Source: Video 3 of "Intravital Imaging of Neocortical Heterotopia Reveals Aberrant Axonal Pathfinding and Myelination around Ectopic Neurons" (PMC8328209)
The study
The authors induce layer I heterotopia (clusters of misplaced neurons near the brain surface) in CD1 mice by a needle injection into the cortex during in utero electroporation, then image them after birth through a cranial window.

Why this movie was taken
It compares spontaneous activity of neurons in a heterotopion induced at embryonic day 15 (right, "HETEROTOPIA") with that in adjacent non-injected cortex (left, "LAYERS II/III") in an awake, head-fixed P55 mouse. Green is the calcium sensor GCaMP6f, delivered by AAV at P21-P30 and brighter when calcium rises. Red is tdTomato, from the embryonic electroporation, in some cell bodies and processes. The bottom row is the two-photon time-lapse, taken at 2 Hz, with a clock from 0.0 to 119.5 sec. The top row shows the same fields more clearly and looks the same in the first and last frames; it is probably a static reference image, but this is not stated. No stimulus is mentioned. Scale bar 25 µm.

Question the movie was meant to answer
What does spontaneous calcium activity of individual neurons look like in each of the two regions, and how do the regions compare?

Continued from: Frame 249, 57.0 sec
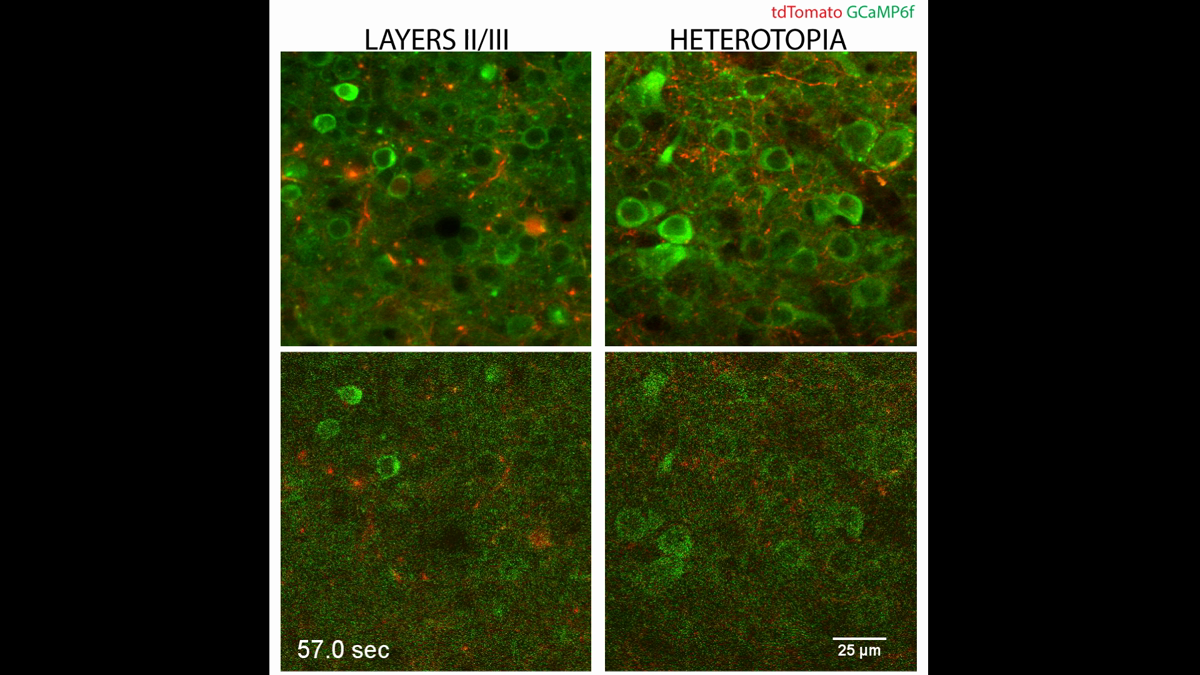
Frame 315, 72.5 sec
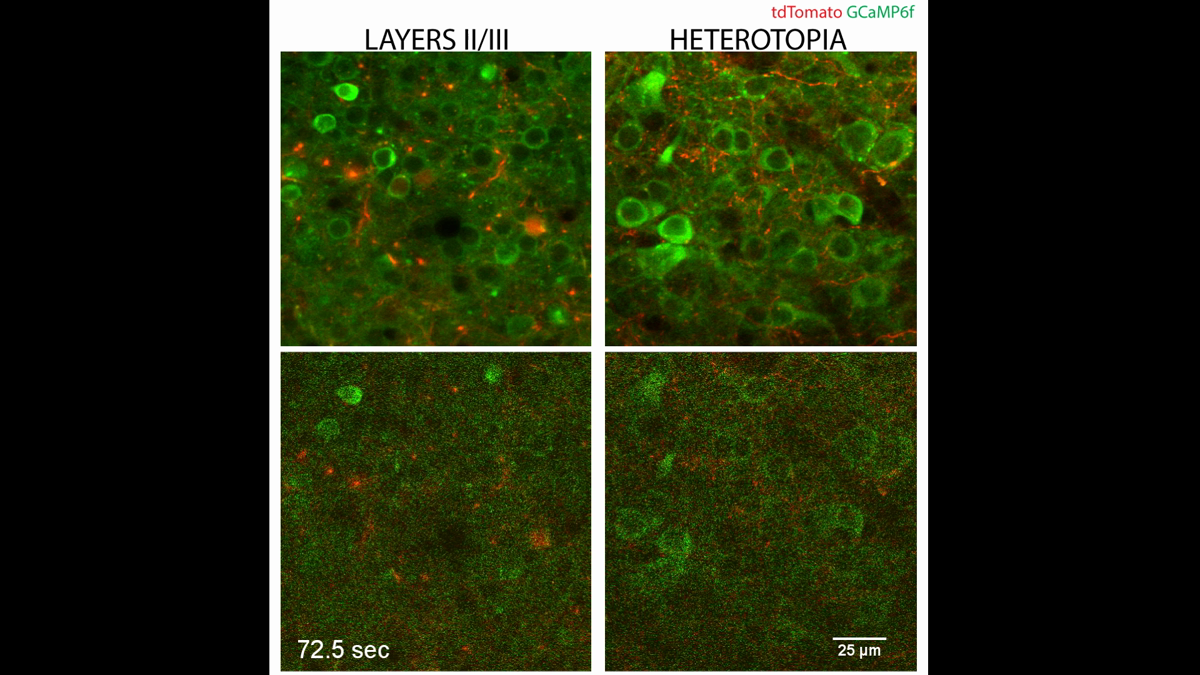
Heterotopic fibres take up calcium together in a strong, brief episode before single neurons again fire separately. At 59.5 sec beaded puncta light up across the upper cluster and around the rims of the large edge pair, much as at 27.0 sec, and have faded by 61-62 sec. Bouton-bearing axons or fine dendrites probably share an input. Few somata join in, and tdTomato structures stay unchanged, so a focus shift is unlikely. One of the touching paired somata then forms a ring at 66.5-67.0 sec. At 68.0 sec a soma beside the brightest-expressing neuron lights up with a tapering process, probably a dendrite reached by back-propagating spikes, and the pyramidal-like cell flickers half a second later. One of the large edge cells fills with signal at 69.5 sec while its partner does not, so the two can fire separately.

In layers II/III, a compact, probably somatic profile at the field's edge rises from 58.0 sec, stays intensely bright from 59.0 to 61.5 sec and is dim by 64.0 sec, suggesting prolonged firing within a neuropil rise. The recurrently active second neuron fires strongly at 60.0 sec and again at 66.0 sec, when the neuropil also rises, and is nearly lost now, while its earlier partner stays quiet.

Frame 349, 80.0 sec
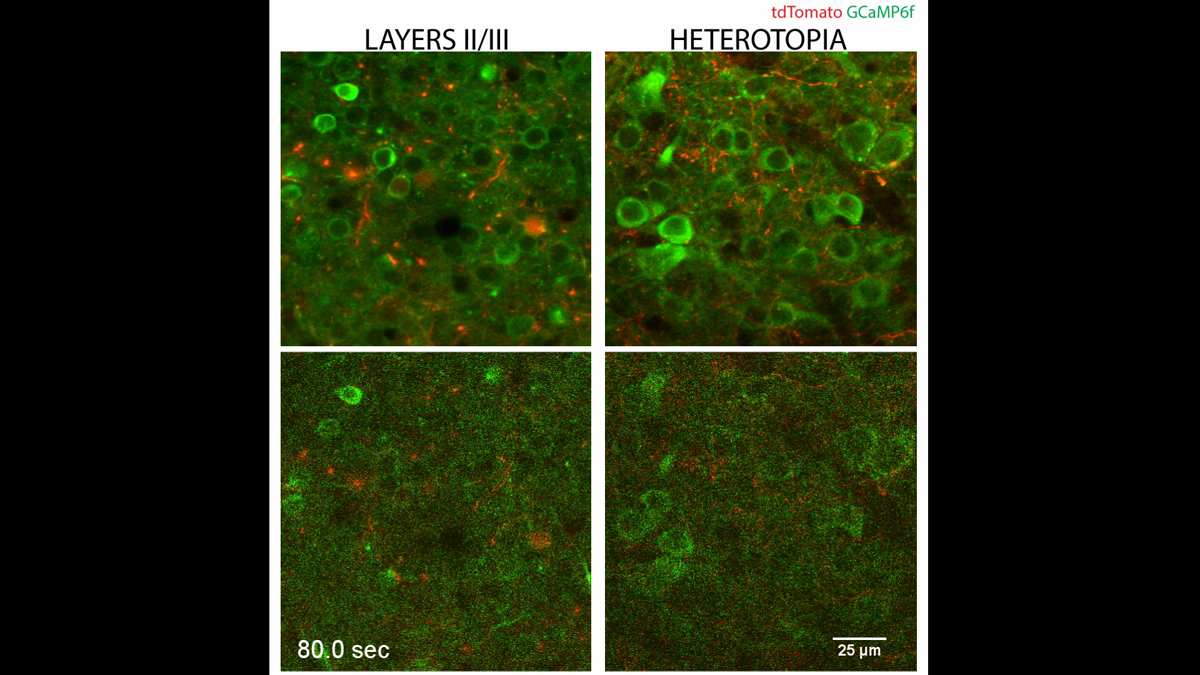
Neighbouring heterotopic neurons fire one after another, without the cluster discharging as a whole. A soma at the cluster's side peaks as a bright ring at 75.5 sec and is back near baseline by 76.5 sec; the brightest-expressing cell next to it jumps at 77.0 sec, outlining a process, and is half cleared by 77.5 sec; a more central soma peaks strongly at 78.5 sec and is lost by 80.0 sec, when a cell beside the first one appears. Each soma clears within about a second, as expected of compact bursts. Intervals of about 1.5 seconds are too long for a direct synaptic relay; independent bursts or slowly varying shared input is more plausible. The brightest-expressing cell is therefore not merely a static high expresser: it has calcium transients too.

In layers II/III, the recurrently active second neuron fires compactly at 76.0 sec and is lost by 77.5 sec, while its earlier partner stays near baseline. At 80.0 sec somata at one edge, a bright edge process, another long neurite and scattered puncta rise together, resembling the 39.0 sec episode. tdTomato structures look much as before, so a brief rise in local input is more likely here than a focus shift.

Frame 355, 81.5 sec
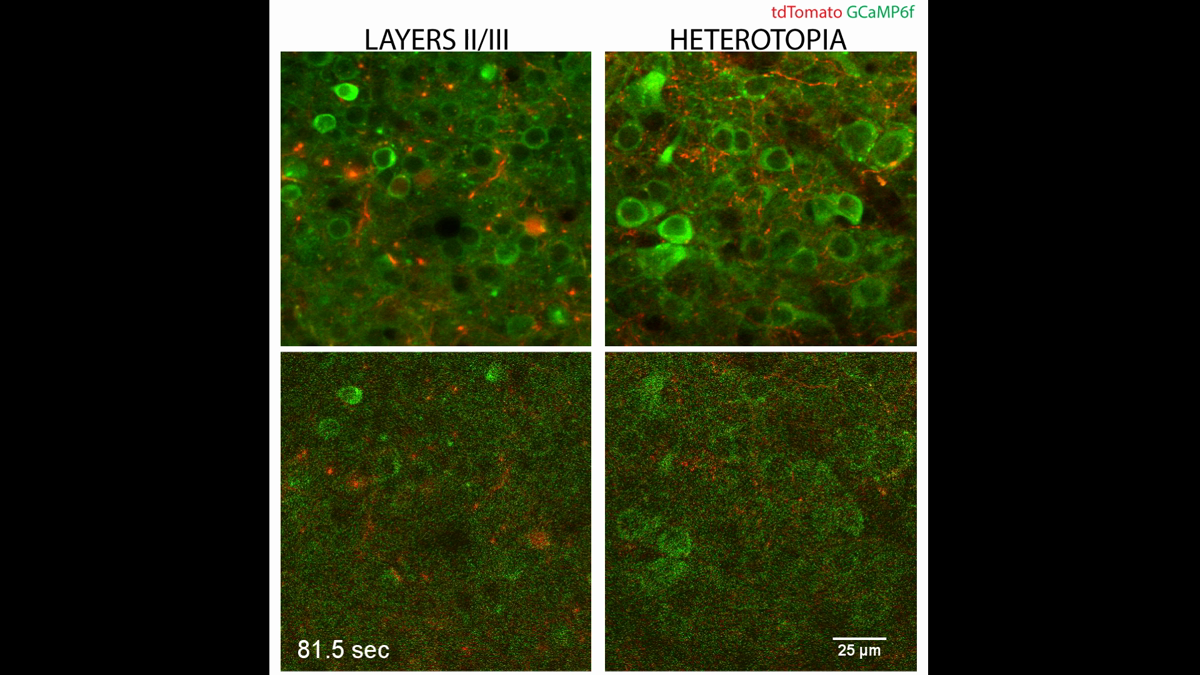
The recurrently active second neuron in layers II/III has fired again, about 4.5 seconds after its previous burst. Its soma is indistinct at 80.0 sec, a clear ring at 80.5 sec, weaker at 81.0 sec and only a faint crescent now. This peak is lower than at 16.0 or 35.0 sec and outlines no long processes, so the cell probably fired fewer spikes and its pumps and exchangers cleared the smaller calcium load within about a second. Its earlier partner stays quiet.

The episode seen at 80.0 sec is ending: the edge process and scattered puncta fade from 80.5 sec, just as this neuron peaks, and the neuropil is back near baseline now. The same local input may have helped recruit it, but it often fires without such an episode, so the timing could be chance.

In the heterotopion, the cell that appeared at 80.0 sec is already lost by 80.5 sec, probably a very small event, and the neighbouring bright somata stay level. No neuron there shows a strong new transient.

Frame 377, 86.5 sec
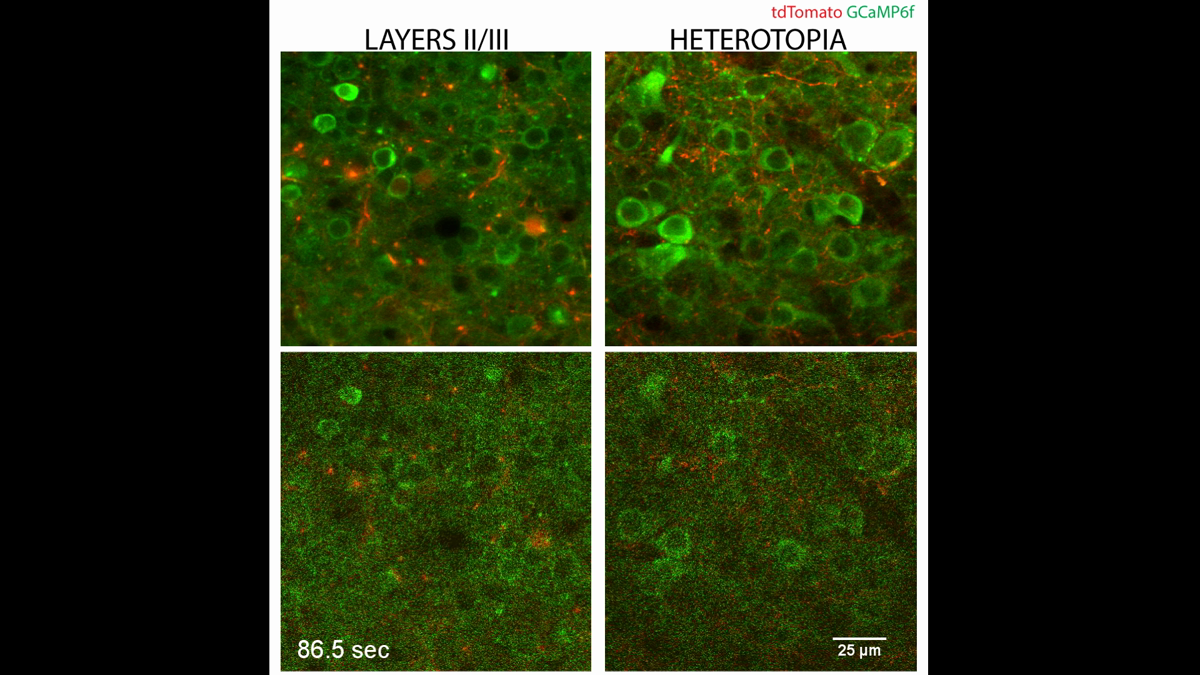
Heterotopic fibres take up calcium together again, with several somata firing one at a time around the episode. A lower soma lights up at 82.5 sec, stays bright for about a second and fades by 84.5 sec; another near the bottom forms a ring at 84.0 sec. Beads brighten in the upper cluster and along the rims of the large edge pair at 85.0-86.0 sec, at the sites active at 27.0 and 59.5 sec, so the same axons or dendrites are probably recruited again. A soma below the cluster's centre peaks sharply at 85.0 sec with a short process, is lost by 86.0 sec and returns as a ring at 86.5 sec, so it fired twice rather than clearing slowly. One of the touching paired somata rises at 85.5 sec and is clearest at 86.5 sec.

Layers II/III stay quiet until 86.0 sec; by 86.5 sec diffuse neuropil signal reaches about 30% above baseline, its largest rise so far, while tdTomato structures change little, favouring a surge in local input over a focus shift. The neuron that fired at 14.0 sec forms a faint partial ring at 85.5-86.5 sec, at most a small transient, and its recurrently active partner does not fire strongly.

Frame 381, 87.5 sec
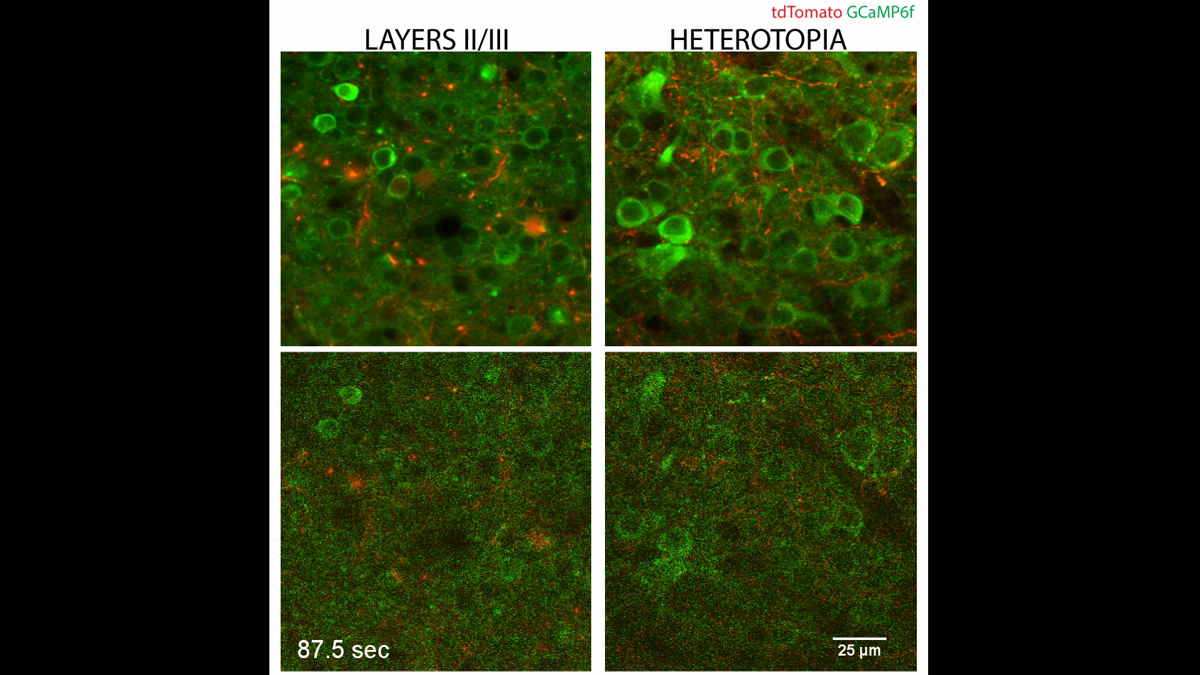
The layer II/III input episode is easing but not over: the diffuse neuropil signal that peaked at 86.5 sec is lower at 87.0 sec and still about halfway above baseline at 87.5 sec. An edge neuron that fired at 39.5 sec forms a brief ring at 87.0 sec within it. tdTomato structures and the steadily visible somata persist, so calcium clearance from fine axons and dendrites is likelier than a focus shift. The first neuron's partial ring fades without growing into a burst, and its recurrently active partner stays quiet, so even this strong input recruits few somata here.

In the heterotopion, the soma below the cluster's centre reaches the peak of its second event at 87.0 sec and is nearly lost one sample later. That fast fall matches its first event and marks another compact burst. The touching paired soma also fades, while beads in the upper cluster and along the rims of the large edge pair brighten again at 87.5 sec. tdTomato sharpness is unchanged, so the fibres have probably been driven a second time within three seconds.

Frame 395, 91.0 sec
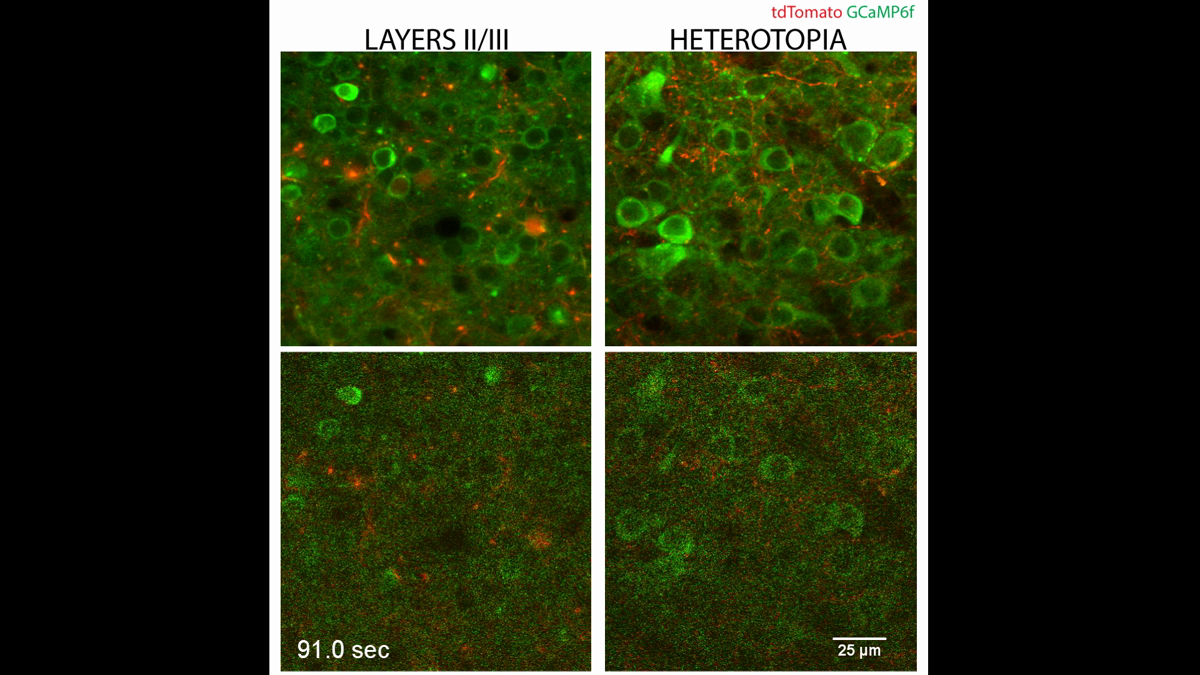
Several layer II/III somata with slowly varying signal rise together within a renewed surge of local input. Neuropil signal, never fully back to baseline, climbs again to a second peak at 89.0-89.5 sec and subsides by 91.0 sec. The steadily visible soma is modest until 88.5 sec, clearly brighter at 89.0 sec and still raised at 91.0 sec. A second bright soma is strongest at 90.5 sec, and an edge soma and one beside a tdTomato process become clearer from about 89.5 sec. Another strongly expressing neighbour and the tdTomato structures do not change, so a focus shift is unlikely; repeated spiking under shared drive could sustain this calcium, perhaps in neurons that fire more tonically than the bursting pair. Isolated neurite spots at 88.0 and 89.5 sec are more like brief local calcium entry. The two neurons that fired in sequence earlier show no clear burst.

In the heterotopion, the beads around the large edge pair fade by 90.0 sec. A soma below the centre that fired at 78.5 sec forms a brief ring at 90.0 sec, and at 91.0 sec a more central soma newly forms a ring, probably calcium transients in separate cells.

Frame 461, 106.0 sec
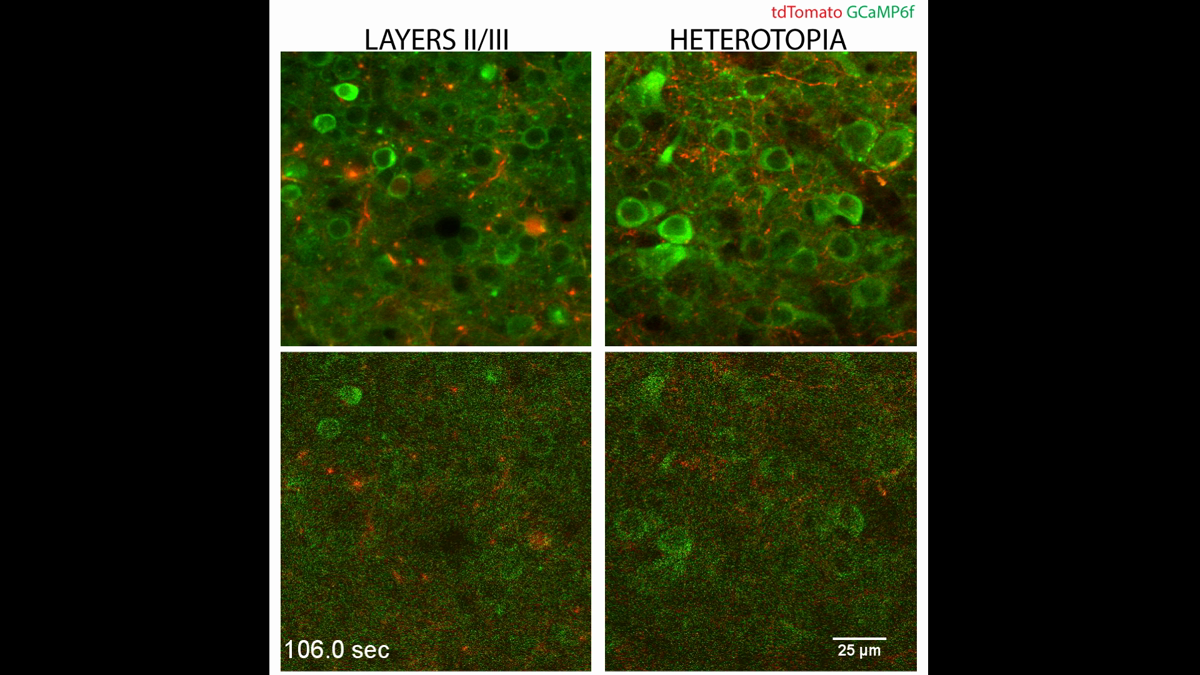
Fine neurites in the heterotopion take up calcium together twice more, again without the cluster discharging. Beads in the upper cluster and on the rims of the large edge pair peak at 95.5 sec, when one large cell also fills, fade by 97.5 sec, and peak again at 98.5-99.0 sec before disappearing by 101.0 sec. The same sites lit up in earlier episodes, so the same fibres are probably recruited repeatedly, at irregular intervals. Beads hugging somata could be axonal boutons contacting these cells, though dendrites remain possible. tdTomato structures stay equally sharp throughout, so a focus shift is a poor explanation. Somata fire separately around these episodes: the central soma that formed a ring at 91.0 sec is lost by 96.0 sec, the cell beneath the brightest-expressing neuron rises at 95.5 sec, and the soma that fired twice near 86 sec forms brief rings at 100.0 and 104.5 sec.

In layers II/III, the joint rise at 91.0 sec has largely subsided by 93.5 sec. The edge neuron fires briefly at 97.5 sec within a small neuropil rise. The recurrently active second neuron forms modest rings at 101.5 and 104.0 sec, while its earlier partner stays quiet.

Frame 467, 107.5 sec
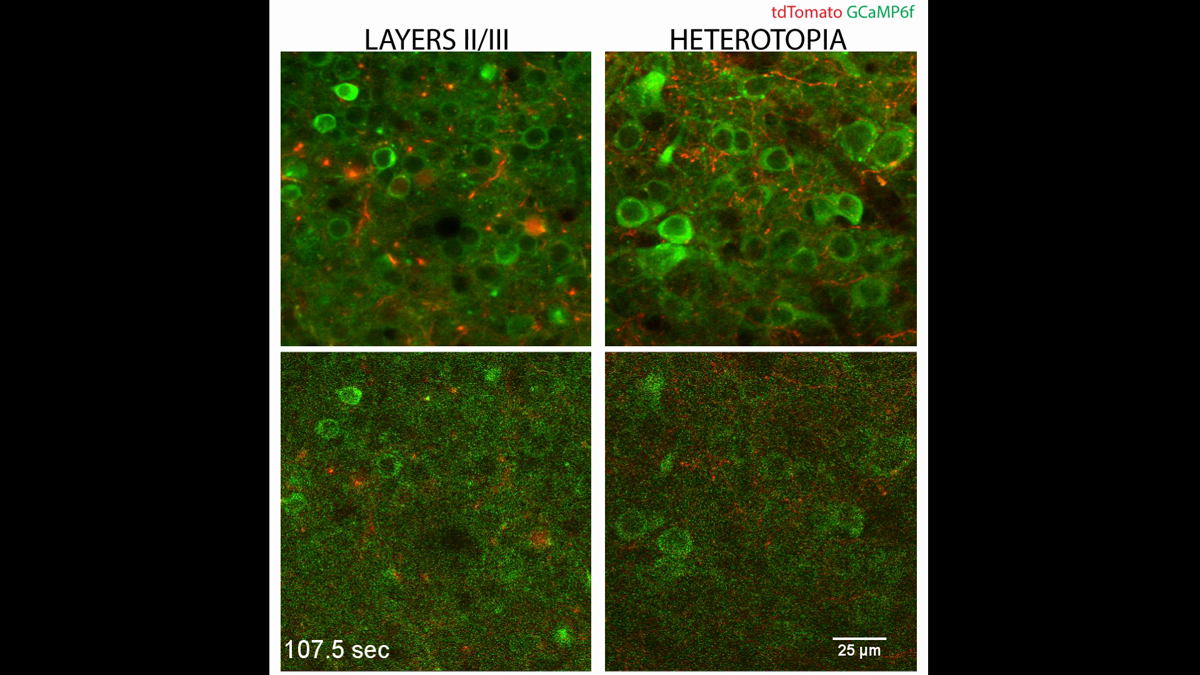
The two neighbouring layer II/III neurons have been active in sequence again, in the same order as at 14-16 sec. The first, weakly tdTomato-positive cell is a clear ring at 106.5 sec, weaker at 107.0 sec and nearly lost at 107.5 sec, when its recurrently active partner forms a ring. Both signals are modest and outline no long processes, suggesting fewer spikes than before. The order may reflect slowly varying shared drive, but since each cell often fires without the other, chance remains possible.

Diffuse neuropil begins to rise at 106.5 sec, together with the first neuron, and is about a fifth above baseline by 107.5 sec, when two edge somata and short neurite segments are also raised. The main tdTomato structures persist. A brief increase in local input is therefore likely and may have helped recruit both neurons.

In the heterotopion, the paired somata and a nearby soma are slightly raised at 106.5 sec and weaker by 107.5 sec, at most small transients, with no renewed beaded neuropil activation.

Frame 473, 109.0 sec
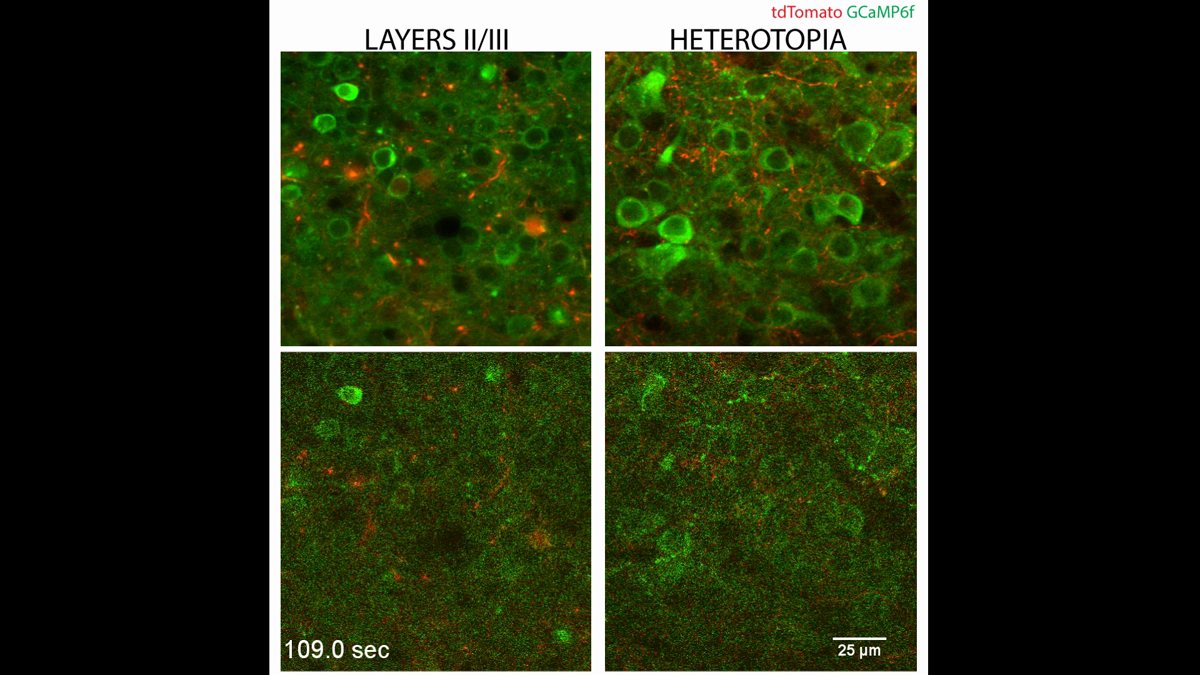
Fine fibres in the heterotopion take up calcium together once more, in their strongest episode so far, and now their course around the cell bodies is clearer. At 108.5 sec a thin strand lights up along the border between the brightest-expressing neuron and the cell beneath it, and beads appear beside the large edge pair. By 109.0 sec strands are bright across the upper cluster, over another strongly expressing cell and along the pair's rims, while the strand at the brightest neuron extends beyond it. The somata they border do not brighten with them. This favours thin neurites running over the cells, perhaps axons bringing shared input, over firing of the somata themselves. The tdTomato mesh is unchanged, so a focus shift does not explain it, and these fibres show little tdTomato of their own.

In layers II/III the input episode is ending. The recurrently active neuron's ring fades to a partial outline, and one of the edge somata is lost by about 109.0 sec. The steadily visible soma keeps brightening as the neuropil falls. Its bright neighbour stays level and tdTomato structures do not sharpen, so this is probably a slow calcium rise in that cell alone.

